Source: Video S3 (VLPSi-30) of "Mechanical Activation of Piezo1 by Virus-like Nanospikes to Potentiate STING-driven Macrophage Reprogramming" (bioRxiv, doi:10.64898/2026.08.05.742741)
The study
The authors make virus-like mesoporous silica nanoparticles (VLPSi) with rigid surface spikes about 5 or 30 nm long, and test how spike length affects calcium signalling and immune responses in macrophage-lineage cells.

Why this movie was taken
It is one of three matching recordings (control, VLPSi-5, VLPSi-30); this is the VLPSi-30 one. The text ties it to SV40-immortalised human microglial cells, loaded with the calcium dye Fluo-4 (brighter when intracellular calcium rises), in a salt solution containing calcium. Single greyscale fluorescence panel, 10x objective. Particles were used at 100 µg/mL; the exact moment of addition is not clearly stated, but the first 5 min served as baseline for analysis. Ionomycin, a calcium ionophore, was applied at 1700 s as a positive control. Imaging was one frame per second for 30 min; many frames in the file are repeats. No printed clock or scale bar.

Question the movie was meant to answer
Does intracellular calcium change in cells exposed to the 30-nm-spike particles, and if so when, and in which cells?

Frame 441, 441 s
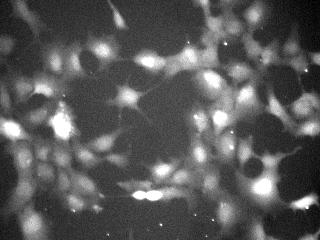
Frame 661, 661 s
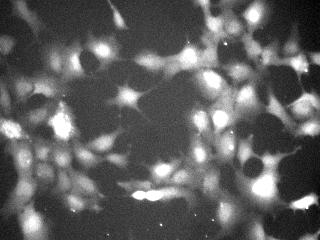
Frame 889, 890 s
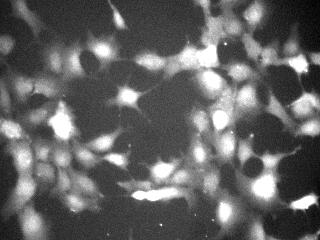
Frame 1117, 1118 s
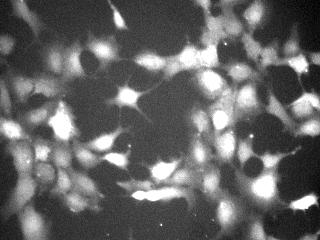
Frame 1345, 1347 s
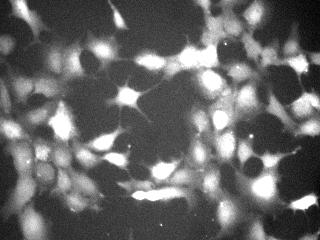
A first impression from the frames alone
Some cells' own pulses look brighter than their later ionomycin level. The gap-side cell is near white at 308-360 s, the round-gap cell at 565-616 s and the left-edge cell at 441-514 s. After ionomycin (1748-1800 s) each looks dimmer than at its own peak. Ionomycin in a calcium bath should set the upper limit, so either these cells lost dye after their pulse (brief membrane leak, export, bleaching), changed thickness, or ionomycin did not saturate the dye. A post-pulse loss of ceiling confined to responders would suggest transient membrane wounding followed by resealing. It would also reopen the dye-leak idea that the notes set aside for the left-edge cell.

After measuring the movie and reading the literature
Some calcium pulses outshine the ionomycin control
In the 30-nm-spike movie 5 of 63 measured cell regions glow brighter during a brief calcium pulse than after the calcium-raising control drug; this most likely means the drug level was not a true maximum, and whether any cell lost dye is untested.

What cannot be tested comes first: this movie has no leak dye, no calcium-insensitive dye, no unclipped data and no second ionomycin dose. Cause is therefore inferred throughout.

The claim is that some microglial cells exposed to 30-nm-spike particles are brighter in their own calcium pulse than after ionomycin. It holds clearly for one of the three named cells. The gap-side cell peaks at 234 and reaches at most 196 later, with clipping hiding part of the peak. The left-edge cell exceeds by 7 levels raw and 17 after background subtraction, but is clipped. The round-gap cell does not convincingly exceed. Over the field, 5 of 63 regions exceed by more than 5 levels, or 7 of 63 after background subtraction. Forty of 63 are too clipped under ionomycin to be read.

That all of these are pulsing cells is nearly guaranteed by the measure. The fairer test asks whether ionomycin does less in cells that pulsed. The rise itself does not differ: 34.6 against 36.4, p=0.93, and 33.7 against 32.9 after subtraction, p=0.68. Relative to baseline, however, background-subtracted ionomycin is lower in the 9 readable pulsing regions, 1.90 against 2.16 in 14 others (p=0.047, uncorrected). This counts against my reading. It does not follow the excess: the 4 regions that exceed have 2.09 (p=0.38), while three of the low ones never exceeded. Samples are small.

The gap cell has the lowest ratio of the pulsing regions, 1.36, and its bright core broadened. A shape change or some dye loss in that one cell stays open. Its fall took minutes, carried smaller peaks and ended above baseline, unlike the seconds-long leak described for wounded Dictyostelium (abstract only).

In the other movies no pulse meeting the same definition exceeds: 0 of 1 in control, 0 of 2 in VLPSi-5. Two small control pulses exceed by about 5 levels. These numbers cannot show that the effect needs particles.

The likeliest reading, inferred, is that ionomycin here checked responsiveness and did not set a maximum. A short recording is not enough by itself, as some cells had reached a plateau below their pulse. The paper plots averages and chosen cells that are brightest at the end, and treats ionomycin only as a positive control. Single-cell values in this movie should not be scaled to ionomycin. A repeat with unclipped 12-bit data and an impermeant dye would decide the gap-cell question.

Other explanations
1. Flattening or redistribution in the gap cell (about 15%). Seen: half-height area 252 px baseline, 214 peak, 372 at 1640-1690 s; from a check values minus the dark patch, core 162 to 108, surround 61 to 51. Untested: thickness. Against: area depends on contrast, clipping and neighbours.

2. Dye loss by wounding and resealing, or export (about 15%). For: gap cell ionomycin/baseline 1.36, the lowest of the 14 pulsing regions, against 2.16 in non-pulsing; group difference p=0.047. Against: no drop below baseline, slow oscillatory fall, no deficit in the 4 exceeding regions as a set (n=4, weak power). Untested: leak.

3. Bleaching (about 5%). Some control and VLPSi-5 objects fade steadily, accounting for the other movies' larger excesses. Against: main-movie excess follows a pulse.

4. Clipping: settles the round-gap cell as no excess and makes the left-edge size unreadable; it cannot create the gap-cell excess, only hide part of it. Remaining about 5%: other.

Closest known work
Nearest opened: PMC5769656. Needle wounding of MDCK cells mobilises calcium in neighbours by purinergic signalling. Same: wounding can be followed by calcium rises. Differs: no ionomycin ceiling, no particles. PMC3567097 (opened): single-dye signals saturate at high calcium; a two-dye remedy, no passage on ionomycin. Abstract only: PMC4197445, dye leaks 2-3 s after wounding in Dictyostelium with a transient calcium rise; PMC2866671, silica uptake in microglia; PMC9199162, PIEZO1 in microglia.

Left as new: only the count in this movie, 5 of 63 regions. That uncalibrated ionomycin is not a guaranteed Fmax is general knowledge, for which I found no citation.

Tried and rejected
Drift <=0.3 px; no identical successive kept frames. Gap-cell whole box, 132.3 at peak and 136.9 under ionomycin, and surround 141.8 vs 143.7: both seemed to show no loss, but background rise explains them. Pulsing-only enrichment: circular. Raw ionomycin/baseline equality: did not survive background subtraction for all pulsing regions (p=0.047), so it is no longer used as support. Left-edge excess grew with subtraction, against my 'negligible' reading. Literature: 6 of 10 searches, no direct match.

